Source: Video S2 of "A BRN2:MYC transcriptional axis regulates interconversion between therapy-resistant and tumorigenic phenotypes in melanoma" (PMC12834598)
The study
The authors put a fluorescent reporter of BRN2 promoter activity into human melanoma cell lines and follow living cells to study how cells with high and low BRN2 expression behave and relate to each other.

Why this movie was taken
It follows individual cells and their descendants in a mixed culture of 624-mel human melanoma cells under ordinary culture conditions, with no drug. Grey is the quantitative phase image (ptychography), brighter where there is more cell mass. Red is mCherry with a nuclear localization signal, driven by the BRN2 promoter, so it reports BRN2 promoter activity. Single panel. The figure legend says stills were taken every 30 min for 2 days, but the file has 289 frames, so the frame interval is uncertain. No clock is printed. The white scale bar is unlabelled; it is probably 200 µm, as in the matching figure.

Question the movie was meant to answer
How does reporter level behave over time in single cells and their progeny, and does it have any relation to cell division?

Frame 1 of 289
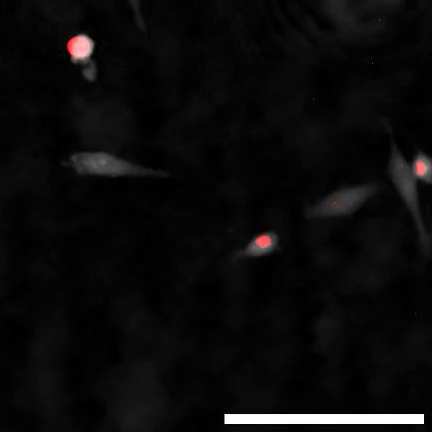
These 624-mel melanoma cells share one culture but differ in how strongly they drive the BRN2 promoter. BRN2 (POU3F2) is a neural-lineage POU-domain transcription factor. In other melanoma work it is linked to invasive, less differentiated states and often opposes MITF, the melanocyte master regulator. Here the promoter drives nuclear mCherry, which reports promoter history more than instantaneous activity. Signal can rise within hours of transcription, but mCherry is usually stable, so it probably falls slowly, partly by dilution at division. Following mothers and daughters can show whether the level is inherited, drifts or switches, and whether changes coincide with mitosis.

The population is already mixed at the start. Two compact cells, one of them beside a spindle-shaped neighbour, have strong reporter confined to the nucleus. The elongated cells, well spread and tapering into thin processes, have little or none; one shows only faint nuclear specks. Shape and reporter seem to go together here, but there are too few cells to generalise.

One reporter-positive cell is round and dense, with mCherry filling most of its body. That fits mitosis, when nuclear envelope breakdown releases the protein, but a rounded, detaching or dying cell could look the same. Later frames should distinguish these: two daughters would confirm division.

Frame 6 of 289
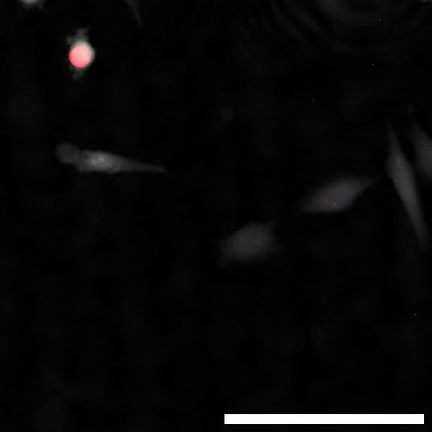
The two compact reporter-positive cells spread and flatten, and their nuclear mCherry drops out of view without either cell dividing. In the central cell it breaks into specks by the second frame, and by the third it is nearly gone there and absent from the cell beyond the spindle-shaped neighbour, so both lose it within the same two frames. Meanwhile the central body widens and dims in phase. Such a loss is probably too fast for mCherry turnover, and dilution by division is ruled out. The dense positive cell keeps its signal, so failing illumination or detection is not the reason. More likely the nucleus flattened with the cell, spreading the same protein thinly enough to fall below the display threshold, though a real drop in reporter cannot be excluded. The earlier link between shape and reporter may therefore partly reflect cell thickness.

The dense, rounded cell repeatedly extends and retracts short processes and its reporter region switches between round and oval, but no daughters appear, so mitosis is unconfirmed and less likely.

The reporter-low elongated cell grows a smooth, low-mass bulge at its blunt end that persists, perhaps a large bleb or a broad protrusion.

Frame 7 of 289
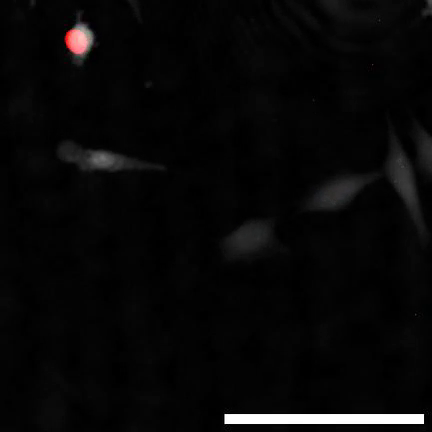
The flattened central cell and the diamond-shaped low cell between it and the spindle are reshaping their edges and reaching toward one another, with no division. The diamond-shaped cell, which never had more than faint nuclear specks, extends its pointed process until the tip reaches, or nearly reaches, the spindle-shaped neighbour. The central cell draws into a narrower body with short points at its margins, one facing the next cell. Local actin-driven protrusion and retraction is the likely cause; whether the tip forms a real junction cannot be told. The central cell's strong nuclear mCherry does not return, so its disappearance was not flicker. The other cell that lost its signal lies beyond the spindle and is partly out of the field.

The dense reporter-positive cell shifts by about half its diameter away from the elongated cell, which barely moves. It keeps its short processes, suggesting weak, changeable adhesion, though passive drift is possible. Its mCherry overhangs one edge of the body, probably from channel offset or movement between exposures, not polarised reporter.

The elongated cell's bulge persists behind a narrow neck, making a typical short-lived bleb less likely.

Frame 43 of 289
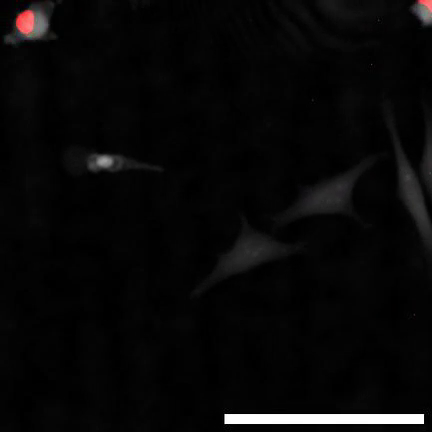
A BRN2-reporter-high cell divides. The dense cell near the dying one elongates into a tapered form at the field's edge, becomes a smooth, mCherry-filled sphere at frame 37 and cleaves at frame 40 into two bright bodies that leave the field together by frame 43. It is probably one cell throughout, so neither shape nor mitosis abolishes its reporter. A separate positive cell with short spikes comes in beside them from about frame 39 and remains.

The central cell and its diamond-shaped low neighbour settle into a spread, multipolar form: each pulls its edge inward between a few anchored tips, leaving long tapering processes and concave sides. Actomyosin tension between adhesions probably makes this shape. The neighbour's tip comes and goes at the spindle-shaped cell without lasting fusion of their outlines. Both cells stay reporter-dim, and neither divides.

The elongated cell with the bulge is probably dying or badly injured. The bulge swells into a smooth, fainter sphere while the body stays fixed in place and grows more compact, as when membrane detaches from a failing cortex and fills with dilute fluid. This replaces the earlier protrusion reading.

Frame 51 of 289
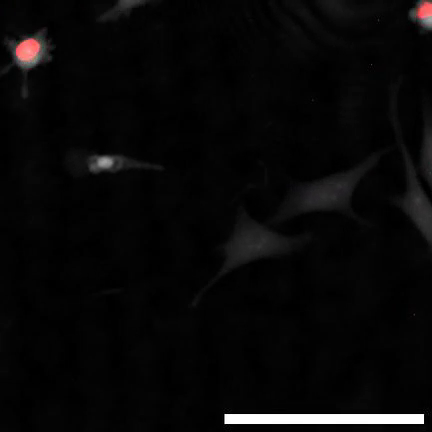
The reporter-positive cell that came in beside the division is alive and adherent: it crawls further into the field toward the dying cell, keeps a bright oval of mCherry within its dense body, and pushes short spikes out and back. By the end it has sent out two longer processes, one with a swollen tip, so it is probably gripping and probing the substrate. Its bright, bounded nucleus shows interphase, and no daughters appear. Another positive cell sits at the opposite corner, and an elongated cell shows only its processes at the field's edge, so its reporter cannot yet be judged.

The central cell and its diamond-shaped neighbour stay reporter-dim and undivided while remodelling. The central cell's rear process thins and lengthens, probably stretched against a lasting adhesion. Its partner reaches toward it until their edges meet or nearly meet, and its opposite tip again approaches the spindle-shaped cell, whose own process has narrowed and lengthened.

The cell with the bulge does not move at all, and the sphere fades slightly, which strengthens the reading of death. The faint drifting threads belong to no cell and are probably fragments.

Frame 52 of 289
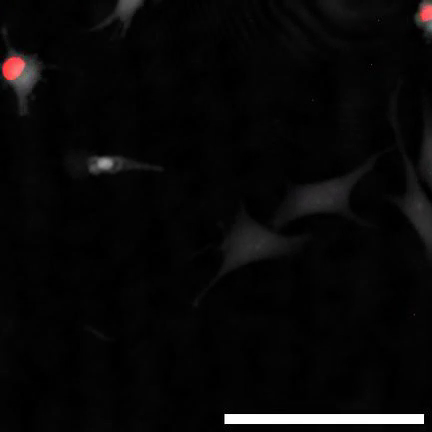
The reporter-positive cell near the dying cell turns its probing into movement. The process with the swollen tip advances and thickens into a broad wedge, and the body follows by roughly one nuclear diameter, about 23 µm, leaving a thin tail on the side it came from. Traction on adhesions in that leading process probably pulls the cell forward. Its body spreads and loses phase brightness, yet nuclear mCherry stays strong and bounded. Spreading therefore does not always extinguish the signal, which weakens the idea that flattening alone dimmed the two cells at the start, although this nucleus has not visibly enlarged. The nucleus appears at one side of the body, but fluorescence is shifted a few micrometres that way in round cells too, so real displacement is uncertain.

The elongated cell at the field's edge reaches further in and forms a second process; its nucleus is still outside, so its reporter level is unknown. The central cell and its partner barely change: the central cell's rear tip stays anchored, and their mutual contact remains marginal. The dying cell is motionless, and no cell divides.

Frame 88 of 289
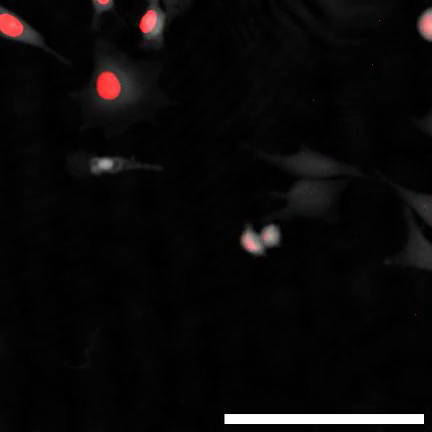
The low-reporter cells divide one after another. The diamond-shaped partner goes from fully spread at frame 76 to a dense sphere at frame 77 and is two overlapping bodies by frames 83-84. The spindle-shaped cell rounds at frame 80 and is two spheres at frame 82. The central cell rounds at frame 85 and is two dense, touching daughters at frame 88, while the other pairs have already spread. Spheres last two to about five frames, a normal human mitosis if frames are about 10 min apart.

mCherry becomes visible in the rounded cells and fades again as daughters spread, too quickly for simple synthesis and turnover of a stable protein. Rounding probably concentrates a low reporter pool above threshold, although promoter induction could contribute. The two compact cells at the start may therefore have been recent daughters rather than truly BRN2-high, but they lay about 160 µm apart with two cells between them, so they were probably not sisters.

The positive cell near the dying one supports a real difference in level: it spreads abruptly into a thin sheet between frames 78 and 80, yet its nucleus stays bright. More positive cells migrate in nearby; the dying cell remains motionless.

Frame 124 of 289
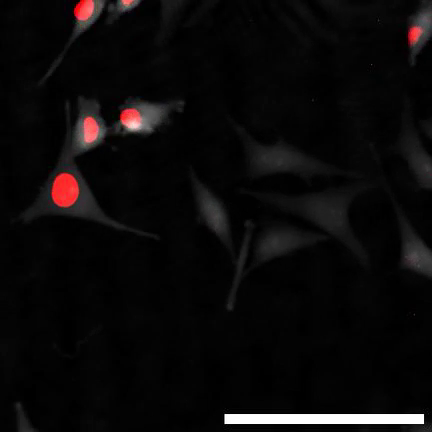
The spread BRN2-reporter-high cell takes hold of the dying cell and then divides. The corpse stays fixed until frame 103. A second positive cell migrating past lays a process against its blunt end at frames 101-103, and at frame 104 the corpse swings free, perhaps loosened by that contact. It then swings against the spread cell and lies over its nucleus by frames 108-112; engulfment is plausible, but adhesion on top would look similar. The sheet contracts at frame 114, is a dense, mCherry-filled sphere at frame 115, cleaves at frame 116 and is two daughters by frame 117. They separate but stay joined by a thin strand, and one carries a dense mass beside its nucleus, probably the corpse.

Both daughters keep strong nuclear mCherry, while the central low-reporter daughters lose theirs from view by about frame 92 as they spread. Level therefore appears to follow lineage, though inherited stable protein alone could explain this. The passing positive cell spreads into a three-pointed form with its nucleus still bright, further evidence that spreading alone does not erase high signal.

A small fifth body among the low cells stretches into a rod without a visible nucleus, perhaps a cell fragment or an extra daughter.

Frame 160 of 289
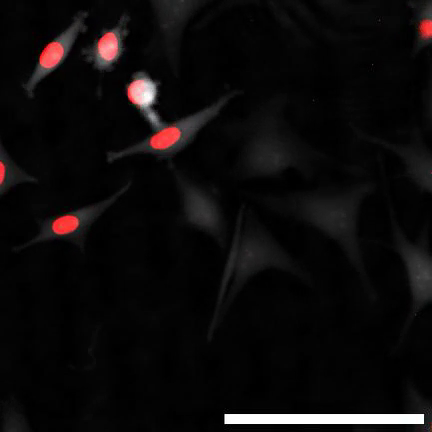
A second BRN2-reporter-high cell divides. The three-pointed cell is still spread at frame 133. At frame 134 it is a smooth, dense sphere filled with mCherry, as expected when the nuclear envelope breaks down and frees the protein. It cleaves at frame 138, and by frame 142 two spreading daughters lie joined by a thin strand, mCherry back in compact nuclei. If the file spans two days (about 10 min per frame), rounding to cleavage took about 40 min. Both daughters stay bright: splitting the pool between two smaller nuclei need not lower its concentration, so inheritance of existing protein is enough to explain it.

The earlier sisters diverge in shape but not reporter. One elongates; the other becomes dense and rounded, with its mCherry bounded, so mitosis is not evident. The dense mass lies between them at frame 148 and by frame 150 projects from the rounded sister alone, so it has changed hands. It then swings around that cell's edge, and the thick stalk toward the sister at frame 160 is probably this same body.

The low-reporter cells spread thinner and stay dim, and the rod lengthens along its neighbour.

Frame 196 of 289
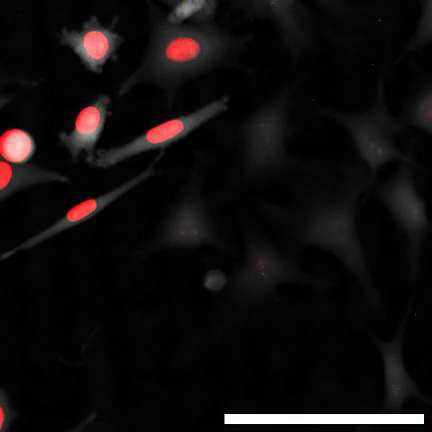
The BRN2-reporter-high sisters hold their level while passing a dense body between them. The rounded sister spreads at frames 167-168 with the body between the two cells, and by frame 172 it lies against the other sister. It overlies that sister's nucleus around frames 178-180, is back beside the first by frame 184, crosses the first one's nucleus at frame 190 and then moves off beyond it. It is probably the corpse, clinging to cell surfaces, which makes engulfment unlikely.

Two other positive cells only touch at frame 190: two arrived and two part, so this is no division. By frame 194 a smooth, mCherry-filled sphere lies nearby, probably one of them entering mitosis.

A low-reporter cell at the field's edge rounds at frames 166-167, is two spheres at frame 168 and two narrow cells by frame 171. It is probably a daughter of the spindle-shaped cell that divided at frame 82, which gives a cycle of about 86 frames, roughly 14 h at 10 min per frame. Faint mCherry appears, then fades as the followed daughter spreads, again favouring concentration of a small pool over promoter induction.

The rod collapses into blebs, then a smooth sphere, as expected of a dying cell or fragment. The low cell beside it begins to show faint nuclear specks from about frame 182.

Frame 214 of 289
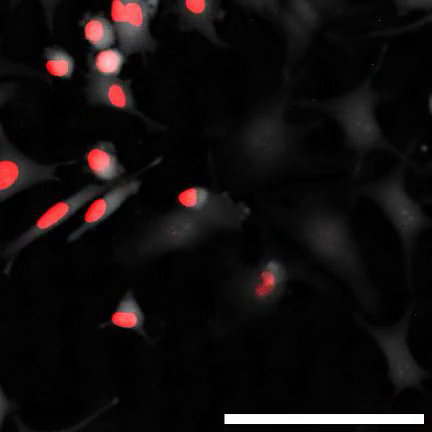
The BRN2-reporter-high cells go through a burst of divisions while the low cells between them stay spread and undivided. The mCherry-filled sphere proves mitotic: it splits by frame 198. The slender upper cell rounds at frame 203 and splits by 205; the broad spread cell rounds at frame 206 and splits by 208. Two spiky neighbours round up with mCherry throughout and split by frames 209 and 213. The slender and broad cells are the sisters born at frames 116-117, so they divide within about three frames of each other after a cycle of about 90 frames, some 15 h at 10 min per frame. Shared ancestry thus explains part of the clustering; it does not show that BRN2 drives division.

All visible daughters keep strong mCherry in compact nuclei as they separate, some along thin strands. Division therefore does not reset the reporter, though inherited protein still suffices. One daughter settles against a low cell whose nucleus stays dim, so brief contact does not visibly raise its reporter.

Another low cell's faint nuclear specks strengthen between about frames 196 and 206. Its signal then jumps at frame 207 as the dying sphere slides over the nucleus, leaving a patchy crescent by frame 214. The cargo may deform or thicken that nucleus, or add its own fluorescence, but the earlier specks suggest that some reporter was already building up.

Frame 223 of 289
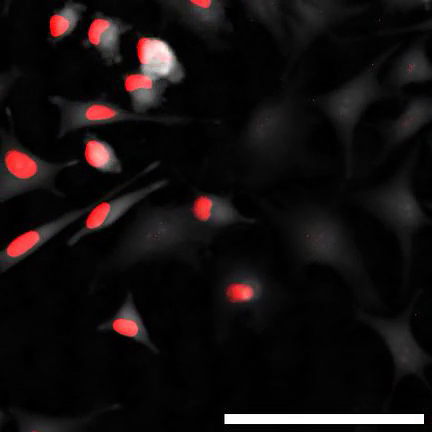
One daughter of the BRN2-reporter-high burst shows that visible mCherry can drop and recover without division. Lying on the low cell, it spreads after frame 217; its nuclear signal turns dim and patchy by frames 218-221, then returns strongly at frames 222-223 as the body becomes compact again. A dip this brief is hard to explain by loss and resynthesis of a stable protein, so nuclear flattening or lifting out of focus is likelier. The underlying nucleus keeps only its own faint specks.

The patchy crescent in the other low cell separates from the dying sphere at frames 217-219 and stays bright on its own, so the sphere is not its main source. It becomes a smooth, brighter oval at frames 221-223 as the sphere slides back over it, so compression or added thickness probably contributes, though induction remains possible. Two cells that enter with faint mCherry also dim as they spread.

The other high daughters stay bright while elongating or reshaping. At frame 215 a dense body, perhaps the travelling corpse, lies against the nucleus of a high cell at the field's edge. From frame 217 a very dense cell is there with its nucleus pressed into a crescent, so it may be carrying or have engulfed such material. No new division is seen.

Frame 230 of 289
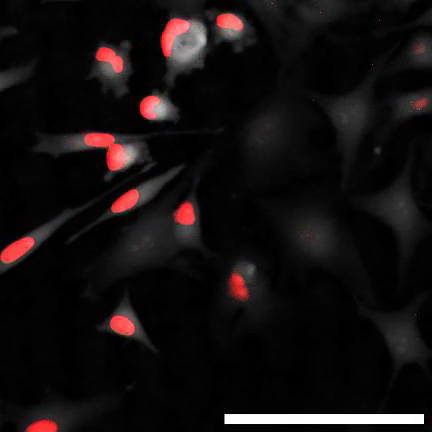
A BRN2-reporter-high cell at the field's edge goes through mitosis. Still broad and spread at frame 223, it is replaced one frame later by a dense sphere with mCherry throughout, probably the same cell. It stays round for about five frames and becomes two touching bodies at frame 229. At 10 min per frame, that is under an hour from rounding to cleavage, normal for human cells. It is probably the daughter that stayed at this edge after the division at frame 138, which again gives a cycle of about 90 frames. Both daughters are bright at separation, then leave view.

Other high cells migrate and reshape without dividing. One crawls against the elongated cell until their nuclei nearly touch, so this pair is a meeting. The very dense cell abruptly flattens at frame 230, exposing a ring-like mass beside its curved nucleus, which suggests a large inclusion or vacuole.

In the low cell, the smooth mCherry oval becomes patchy and ragged again beside the small dense body. Deformation by that cargo probably sets the outline, but the nucleus keeps about ten times the total signal of its earlier specks, so the rise is lasting and induction stays possible. Two low cells at the opposite edge brighten modestly as they thicken, without dividing.

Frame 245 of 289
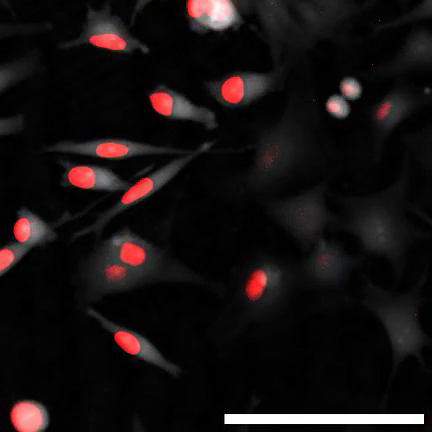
Two low-reporter cells divide, giving the clearest view yet of why their mCherry comes and goes. The broad central cell is still spread at frame 233. It is a dense sphere bright with reporter from frame 234, two daughters at frame 240, and by frame 245 both have flattened and nearly lost visible signal. At frames 241-243 the mCherry sits only in each daughter's compact nucleus, so it is real nuclear reporter and not whole-body autofluorescence. At 10 min per frame this takes about two hours, too brief for a stable protein to be made and destroyed. Compaction of cell and nucleus probably concentrates a small pool above threshold, and focus may contribute. This cell came from the division near frame 83, so it took about 157 frames to divide again, far longer than the 90 or so of the high cells followed. A second low cell rounds by frame 243 and is two small spheres by frame 245, so division is not confined to BRN2-high cells.

A high cell near the opposite edge becomes an mCherry-filled sphere, probably entering mitosis. The other high cells stay bright while elongating. In the very dense cell, two separate mCherry ovals lie on opposite sides of the inclusion at frames 235-236 and then side by side, without division, so it probably has two nuclei.

The low nucleus beneath the high daughter brightens at frame 245; thickening or induction are both possible.

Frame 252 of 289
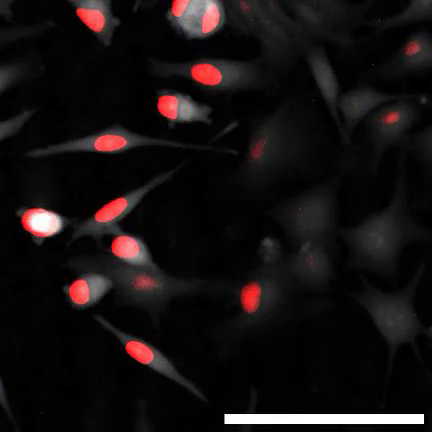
The BRN2-reporter-high and low states persist through contact and division, but one low cell may really be raising its reporter. The small dense body leaves its surface, yet its nucleus stays bright, and its total signal even edges up, although the cell remains flat. That weakens an explanation by cargo and makes promoter induction, or slow build-up of stable mCherry in a cell that does not divide, more plausible.

The high daughter lying on another low cell throws out blebs and ruffles, then crawls off with mCherry intact. The low nucleus dims again, so its brightening was brief. A second high cell crosses the elongated cell and reaches the same low neighbour; this is migration, not division.

The small low-reporter spheres spread within one frame and lose visible mCherry, again favouring concentration by rounding. The mCherry-filled sphere near the opposite edge is replaced by two bright cells at frame 246, consistent with division. At another edge a high cell rounds by frame 249 beside a spiky high cell whose nucleus stays bounded. At frame 252 the sphere probably lies on top of that neighbour, so the very bright body there is two cells; no daughters are resolved.

The very dense cell again shows two mCherry regions around its inclusion: a lobed nucleus, two nuclei or a cell-in-cell structure are all possible, two nuclei being likeliest.

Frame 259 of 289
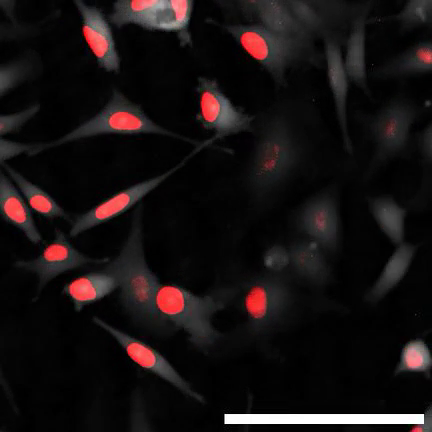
A BRN2-reporter-high cell completes division at the field's edge while lying against another high cell. The mCherry-filled sphere and its spiky neighbour, seen side by side earlier, are superimposed as one dense body at frame 253. By frame 254 the cluster holds three mCherry-bright nuclei, two of them still touching, which separate into three spindle or branched cells. Two daughters plus the undivided neighbour explain the count, so there is no need for a tripolar mitosis. All three stay bright, so division again does not reset the reporter.

In contrast, a star-shaped low cell, still spread at frame 255, is a sphere with visible mCherry at frame 257, two spheres at frame 258 and two elongated, dim daughters at frame 259. It is probably a daughter of the low cell that divided at frame 168, so this low lineage cycles in about 90 frames, like the high cells. A second star-shaped low cell has probably just rounded up, with mCherry newly visible.

One high cell crawls across a low cell whose nucleus stays dim. The flat cell with the bright nucleus keeps its signal, further supporting a real gain of reporter. The very dense cell keeps its inclusion and does not divide.

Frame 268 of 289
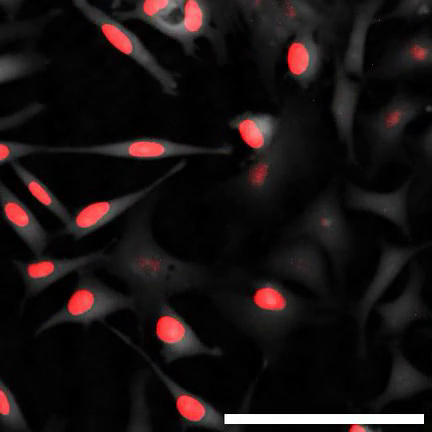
The second star-shaped BRN2-reporter-low cell completes the mitosis it had begun. It is a dense sphere with visible mCherry at frame 261, two spheres at frame 262, and two spread daughters without visible signal by frame 265. At 10 min per frame the signal vanishes within half an hour, again favouring concentration by rounding over synthesis and degradation.

The high cells keep bright, bounded nuclei while they migrate and reshape without dividing. One snaps from a triangle into a spindle at frame 263, probably as a lateral adhesion releases; another crawls off a low cell whose nucleus stays dim. A third presses against a second low cell, a broad one that has not divided since about frame 83; its nuclear signal roughly doubles, perhaps from crowding or from real accumulation.

The flat cell's nucleus stays bright as it turns, including at frames 264-265 when the small dense body is well clear of it, so a gain of reporter remains plausible. By frames 266-268 a dense body lies on that nucleus again. The very dense cell rounds and flattens again without producing daughters; two separate mCherry ovals flank its inclusion, making binucleation more likely, though a hidden bridge or cell-in-cell arrangement remains possible.

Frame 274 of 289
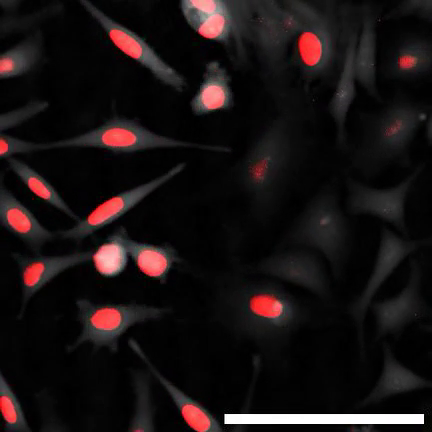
A BRN2-reporter-low cell, the broad star-shaped one beside the high group, is probably entering mitosis. Its dim nuclear mCherry tightens and brightens at frames 271-272 while the body is still spread. At frame 273 the cell pulls in its processes and the signal turns diffuse, and by frame 274 it is probably the dense, mCherry-filled sphere. Nuclear condensation, then envelope breakdown and rounding, would explain this order. Rounding can again concentrate a small pool, though the early brightening could include some induction.

The neighbouring high cell confuses the view: it migrates up to the low cell, rounds at frames 272-273, then extends processes again with its nucleus still bounded. The adjacent bright bodies are therefore probably this cell and the mitotic one, not sister daughters.

Another high cell blebs and crawls away from a low cell whose nucleus stays comparatively dim. The flat cell's bright nucleus persists, although a small dense body again lies beside it, so induction remains unproven. The very dense cell rounds around its inclusion without dividing.

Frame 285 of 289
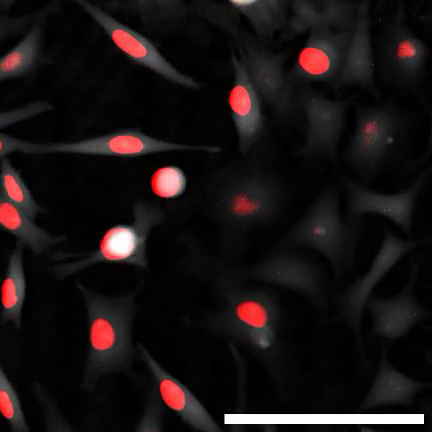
A second BRN2-reporter-high cell is probably entering mitosis while the presumed mitotic low cell fails to divide. The high spindle is still elongated at frame 282. At frame 283 it has pulled in both ends, and from frame 284 it is a dense sphere filled with mCherry, as expected from rounding and envelope breakdown.

The earlier sphere stays round for at least 11 frames, against about five in the edge cell, and no daughters appear. Spindle-checkpoint delay is possible, but so is a detached or dying cell, so my mitotic reading is now less secure. It slides against the neighbouring high cell, which keeps probing and then spreads. By frame 285 the sphere probably lies on top of that cell, their mass and mCherry overlapping; engulfment is not shown.

The blebbing high cell elongates with its nucleus still bright. The flat cell's nucleus also stays bright after the small dense body moves off it, modestly favouring real induction. A second broad, undivided low cell strengthens its nuclear signal as well, with no cargo on it and the nearest high cell separate from it. Most other low neighbours remain dim.

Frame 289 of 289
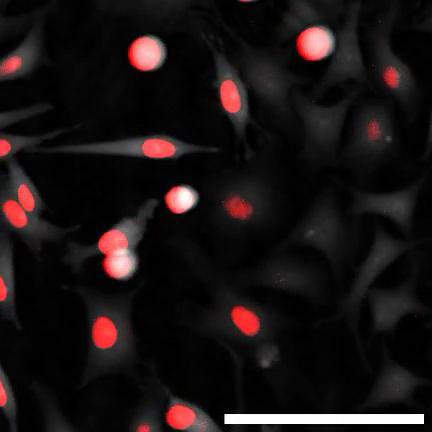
BRN2-reporter-high cells end the movie with another cluster of mitoses. The high cell that rounded by frame 284 cleaves into two mCherry-bright lobes at frame 288, about 90 frames after its probable birth in the division at frame 198. At frame 289 they overlap as one dense body, probably because one daughter rolled over the other, though failed cleavage is possible. The upper spindle rounds between frames 287 and 288. The high cell beside the low group thickens around a still-bounded nucleus at frame 288, then fills with mCherry at frame 289, as when envelope breakdown follows rounding.

The overdue sphere slides off the high cell intact, which argues against engulfment. It remains undivided after about 16 frames, so prolonged arrest or death is increasingly likely; its host keeps ruffling and reaching out in new directions.

The flat cell's nucleus stays bright, with roughly three times the signal it had when it first brightened, and the second broad low cell now has a distinct patchy nucleus too. Neither has divided since about frames 83-88. Overall, high reporter persists through division and low cells also divide, but inherited stable mCherry cannot prove continuous promoter activity, nor does this timing show that BRN2 drives division.

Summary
These 624-mel cells drive the BRN2 promoter at different strengths, and nuclear mCherry carries a record of that activity through division. If the file spans two days, frames are about 10 min apart and the times below follow from that.

Two compact cells at the start spread and lost visible reporter within three frames. The low cells divided at frames 82-88 (about 14 h). High cells crawled in and divided at frames 40 (6.5 h), 116 (19 h) and 138 (23 h), in a burst at frames 198-213 (33-35 h), and again up to frame 289 (48 h). In mitosis mCherry filled the rounded cell, as expected after envelope breakdown, then returned to both daughter nuclei. High cells stayed bright while spreading, migrating and touching low cells. Low cells brightened when rounded and dimmed as daughters spread (frames 234-245, 257-265), probably through concentration of a weak nuclear signal. One elongated cell died early. Two broad low cells that had not divided since frames 83-88 gained lasting nuclear signal.

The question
Partly answered. Reporter level mostly follows lineage: high daughters stayed bright (frames 116-160, 198-214, 224-229, 288), and low daughters became dim again (88-94, 240-245, 258-265). Division neither resets a high level nor converts low cells lastingly. Low signal peaks around mitosis, but too briefly for synthesis and loss of stable protein, so shape is the likelier cause.

Cycle length varied within the low cells more than it separated low from high. Four high cycles took 89-92 frames (about 15 h; 116 to 205 and 208, 138 to 229, 198 to 288). One low branch was as fast (82 to 168, then to 258 and 262). Other low cells took 157 frames or at least 200. A 15 h cycle is short for human cancer cells, so the frames may be more than 10 min apart.

The exceptions are two slow low cells. The flat one showed specks from about frame 182, jumped when a dense body slid over it at frame 207, then roughly tripled by frame 288 whether or not the body was there. The other rose more than tenfold between frames 247 and 289. These are possible low-to-high shifts, either by induction or by stable mCherry building up without dilution by division. No lasting high-to-low switch was seen. Inherited mCherry also hides current promoter activity.

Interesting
1. The two low cells that gained reporter were ones that stopped dividing for at least 200 frames and became very broad. Slow cycling may let a weak promoter's stable product accumulate, or BRN2 may truly rise in slow cells. Other work ties BRN2, through NFIB, to slow-cycling invasive melanoma cells (PMC5474438), yet here the brightest cells cycled quickly. The rise is clear, but its cause is not and there are only two cells. Test with a destabilised reporter and a cell-cycle sensor in the same cells.

2. A very dense high cell wrapped its nucleus around a large inclusion, showed two separate mCherry regions from frame 235, and did not divide while followed (frames 223-274). It appeared just after a dense body lay on a high cell at frame 215. It is probably binucleate, and the inclusion could be a vacuole, an engulfed corpse or another cell. The inclusion is fairly sure, its nature is not. Test with confocal stacks using membrane, DNA and lysosome dyes.

3. High cells repeatedly rode over flat low cells, blebbing and crawling off (frames 214-274), and two sisters passed a corpse back and forth (108-190). High cells may adhere less tightly to the substrate and ignore contact inhibition. The behaviour is clear, but a link to BRN2 is a guess. Test by knocking down BRN2 in sorted high cells, then measuring adhesion and overlap after collision.

